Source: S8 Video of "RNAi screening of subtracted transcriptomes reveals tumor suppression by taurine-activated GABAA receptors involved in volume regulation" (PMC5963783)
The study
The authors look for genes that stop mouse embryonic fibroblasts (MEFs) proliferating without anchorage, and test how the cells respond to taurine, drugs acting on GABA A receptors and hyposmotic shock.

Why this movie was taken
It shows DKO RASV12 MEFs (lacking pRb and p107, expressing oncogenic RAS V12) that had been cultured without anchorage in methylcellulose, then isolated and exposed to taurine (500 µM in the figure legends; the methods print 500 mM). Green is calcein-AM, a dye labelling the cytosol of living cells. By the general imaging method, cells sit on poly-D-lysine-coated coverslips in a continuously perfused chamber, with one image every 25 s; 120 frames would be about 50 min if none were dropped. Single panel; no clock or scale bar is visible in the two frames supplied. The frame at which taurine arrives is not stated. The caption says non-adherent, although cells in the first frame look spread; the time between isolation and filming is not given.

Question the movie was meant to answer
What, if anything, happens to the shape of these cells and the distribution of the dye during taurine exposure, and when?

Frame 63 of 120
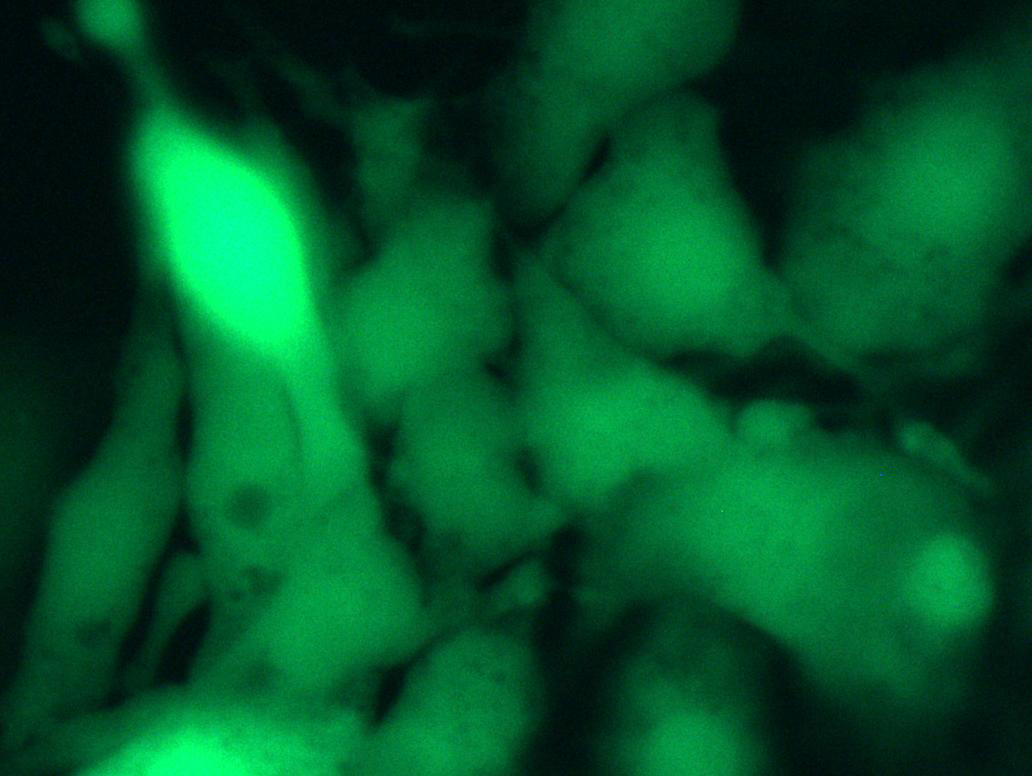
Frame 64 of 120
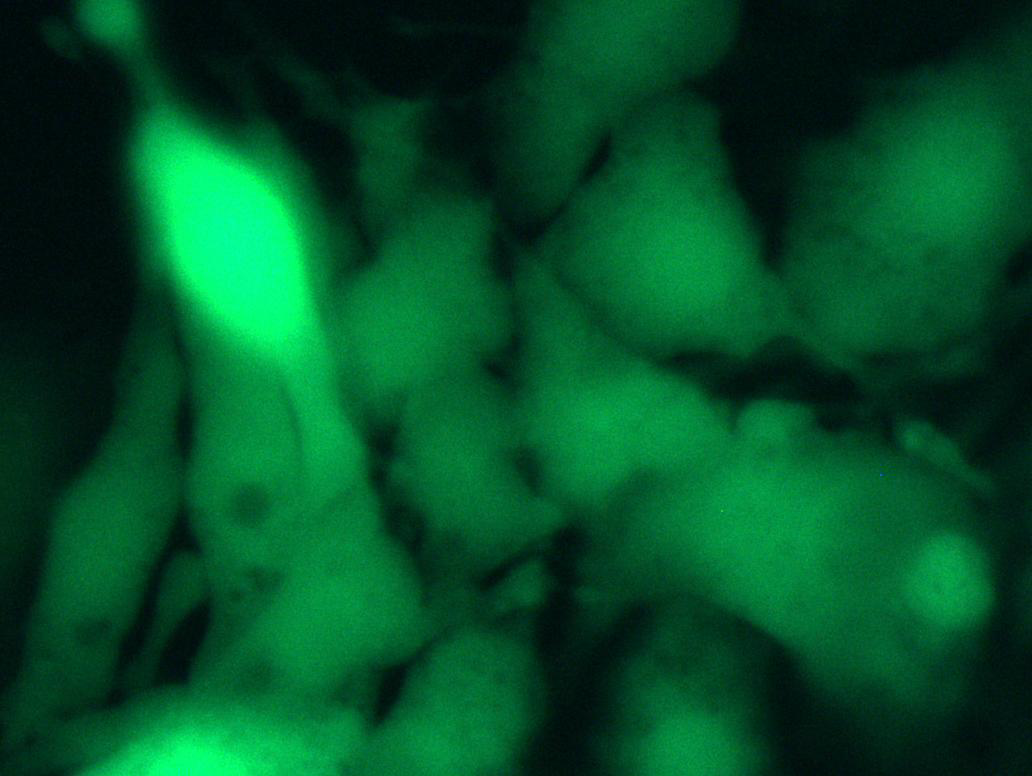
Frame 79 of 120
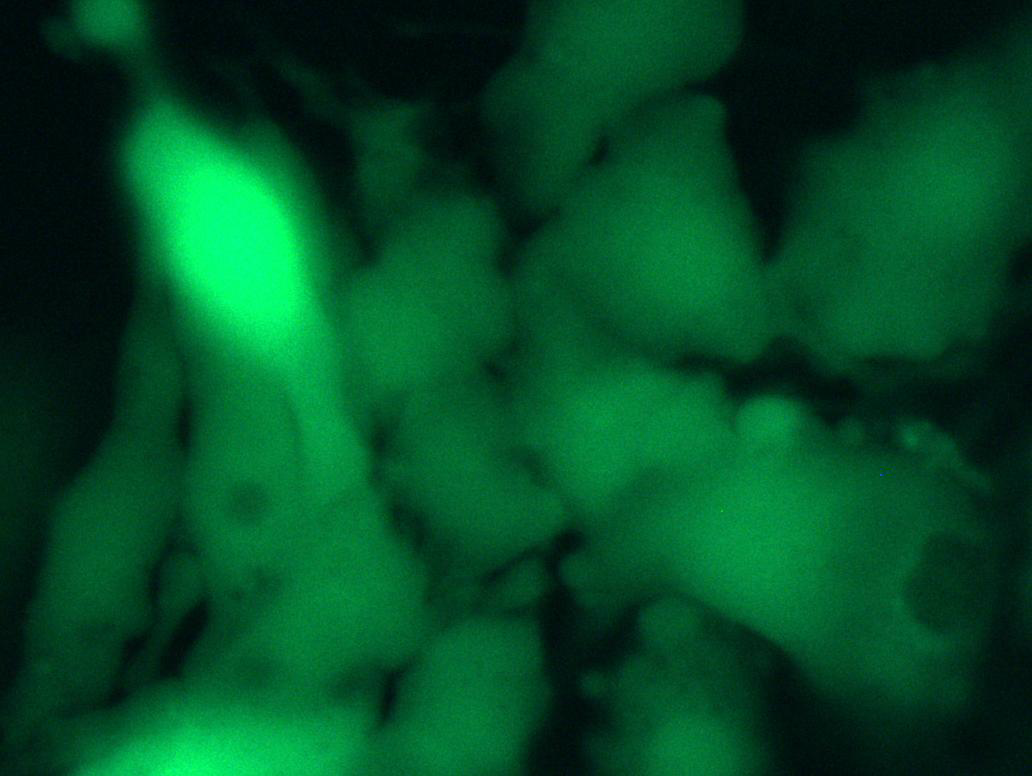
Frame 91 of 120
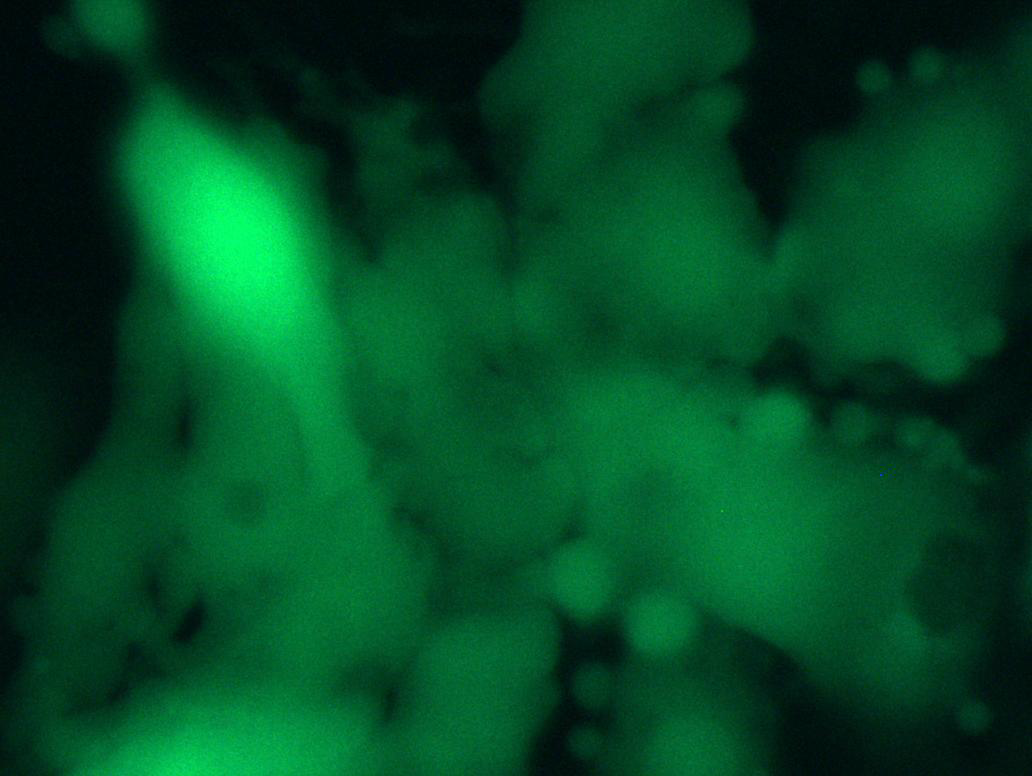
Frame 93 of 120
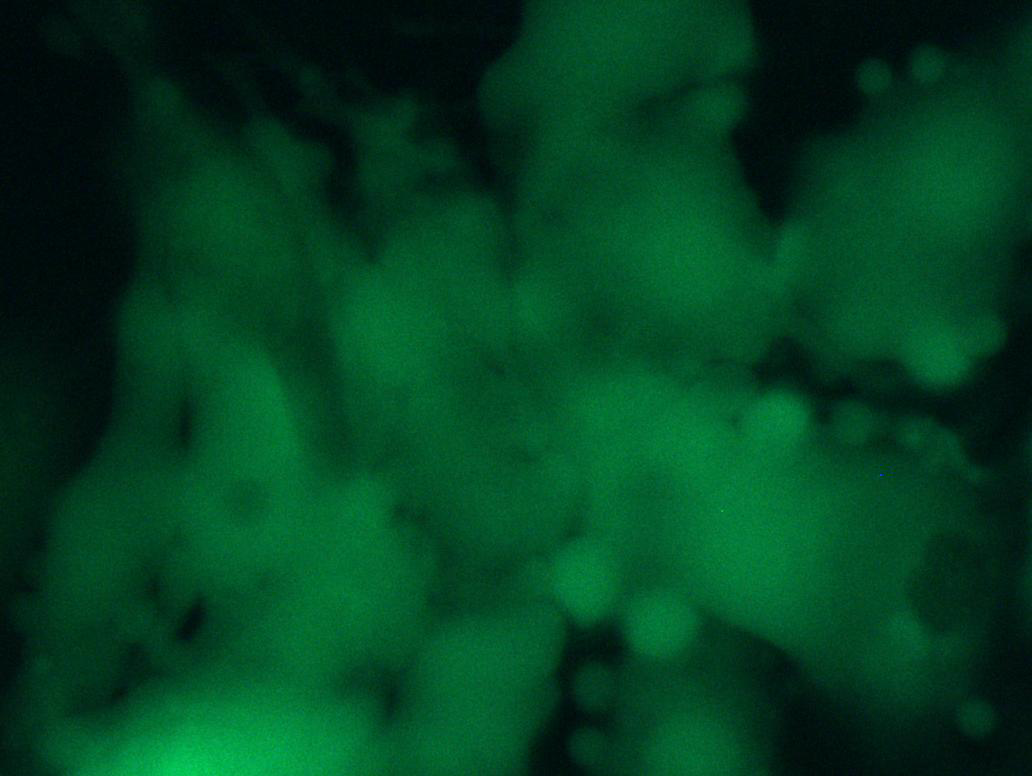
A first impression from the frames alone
A dye-filled inclusion empties suddenly and leaves a lasting dark cavity, which argues against a simple burst inside a closed vacuole. Frames: the inclusion is bright with darker internal spots at frames 64-69, loses its calcein over frames 71-74, and leaves a dark scalloped space that neither collapses nor refills. Inference: if an engulfed cell lysed inside a snug sealed vacuole, its dye should stay there and the site should stay bright. The darkening therefore suggests an outlet to the medium, for example an incompletely internalised or surface-indenting cell, or a vacuole that opened outside. Leakage into the host cytosol is possible, but the host does not visibly brighten and the cavity excludes host dye.

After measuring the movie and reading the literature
A glowing body empties, leaving a dark hollow
In one fibroblast, a dye-filled body lodged at its edge lost most of its dye within about two minutes and left a lasting dark hollow; most of the dye did not appear in the host cell, but where it went and what the body was are untested.

One event, one cell, one movie. What matters most, whether the hollow is open to the bath, could not be tested: there is no membrane dye or bath tracer, and a search for released dye was swamped by field-wide flickers at frames 69, 71 and 92.

What is seen is clear. A rounded, dye-filled body at the right margin of a large cell falls from brightness 126 to 91, 71 and 62 over frames 71-74 and settles near 52, while the host beside it barely changes. One exponential fits, with a time constant of 1.5 frames, about 38 s at the stated interval. There is no shift, refocus or image step then. The hollow has a similar, slightly larger outline than the body, shrinks a little by frame 116, and is lost at an image change at 117. The first reader missed the beginning: at frame 1 the body is dimmer than its host and granular, and it brightens before the host fades.

Did the dye enter the host? A spike-in test shows that all of it would raise the host about 13% over trend. The measured departure is -0.7 to +0.4% with five of five references. But against a flat baseline the rise is up to 5.5%, and the same measure wanders by up to 9% at other times. Release of most of the dye into the host is therefore disfavoured, while a leak of about a quarter or less is not excluded.

The claim that darkening argues against a burst in a sealed vacuole is weaker than it looks. Entotic vacuoles are reported to acidify sharply as the inner cell dies (PMC7822940), so signal might dim in place, though this would be fast. A host vacuole that gathered and discharged dye also fits.

In one of five other movies, S2, a bleb-like body at a cell's edge dims and leaves a lasting dark dent. It is slower, the body grows, and its neighbour fades too, so it shows only that a vacuole is not required. No lodged inclusion going bright to dark was found in the five.

I favour, at about 48%, a separate cell or bleb pressed into the host's edge or in a pocket open to the bath, which became leaky. Cause and destination are inferred. The source paper reports protrusions; Fig 5E, which plots this experiment, shows only percentages. The nearest paper opened, PMC10669708, already has lasting empty-looking vacuoles after engulfment, over hours. What remains new is one abrupt loss in one fibroblast.

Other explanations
1. Engulfed cell in a closed vacuole, signal lost by acid or other quenching: about 16%. For: vacuole pH falls sharply with inner-cell death (PMC7822940), so dye in a sealed vacuole need not stay bright. Against: calcein is nearly pH-insensitive near neutral (established knowledge); tau of about 38 s is fast for acidifying so large a body (inference). No pH probe, untested.
2. Vacuole, once closed, opening to the outside: about 14%. Pixels do not separate it from the favoured reading.
3. Host-made vacuole that gathered calcein, then discharged: about 14%. For: began dimmer than the host and gained brightness. Against: granular texture at f1; rounding up could give the same rise.
4. Leak into the host: about 6%. All-or-most disfavoured (expected about +13%, observed within 0.7% of trend); partial or slow leak not excluded.
5. Focus, drift, splice, bleaching or body leaving the plane: about 2%. No shift or refocus, loss local and abrupt, hollow of similar outline remains.

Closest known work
Nearest opened: PMC10669708, a seemingly empty vacuole persists 12-15 h after an engulfed cell is broken down in senescent MCF7 cells. Same: lasting empty-looking cavity. Differs: breakdown over about 48 h, engulfment shown. Left as new: only the abrupt dye loss on a scale of a minute or two in a RAS V12 MEF, one event, engulfment not shown.
PMC7822940 (opened at passages): vacuolar pH during inner-cell death in entosis. Same: death of internalised cells imaged live. Differs: keima pH sensor, epithelial cancer lines; basis of rival 1.
PMC5624876 (opened at passages): entosis stages in attached cells; inner cell degraded in 9 of 13, exited in 4. Differs: degradation, no calcein trace in the passages read.
PMC11542918 (opened at passages): giant vacuole by a macropinocytosis-like process in suspended, latrunculin-treated MCF-10A. Bears on rival 3; no sudden dye loss in the passages read.
PMC5505699 (not opened, listing only): mitotic entosis.

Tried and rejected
First trace was centred on the wrong pixel; redone with a difference mask. My first host test gave a change under 0.6% over f70-76 against one reference, which was too confident: that ratio reached 1.051 by f80, and other references rise up to 5.5% against a flat baseline, so the claim was narrowed after a spike-in test with 5 references. Bath-plume test: field-wide rises at f69, f71 and f92; the f71 rise on the right is absent at the largest loss (f72); uninformative. Tracking of a second dark spot landed on the wrong place and was dropped. Automated search in six movies finds the inclusion and cell dye losses in S8; many S9/S10 hits look like movement, lysis or image jumps and were not all inspected. My earlier statement that abrupt loss is common in S1 was withdrawn.

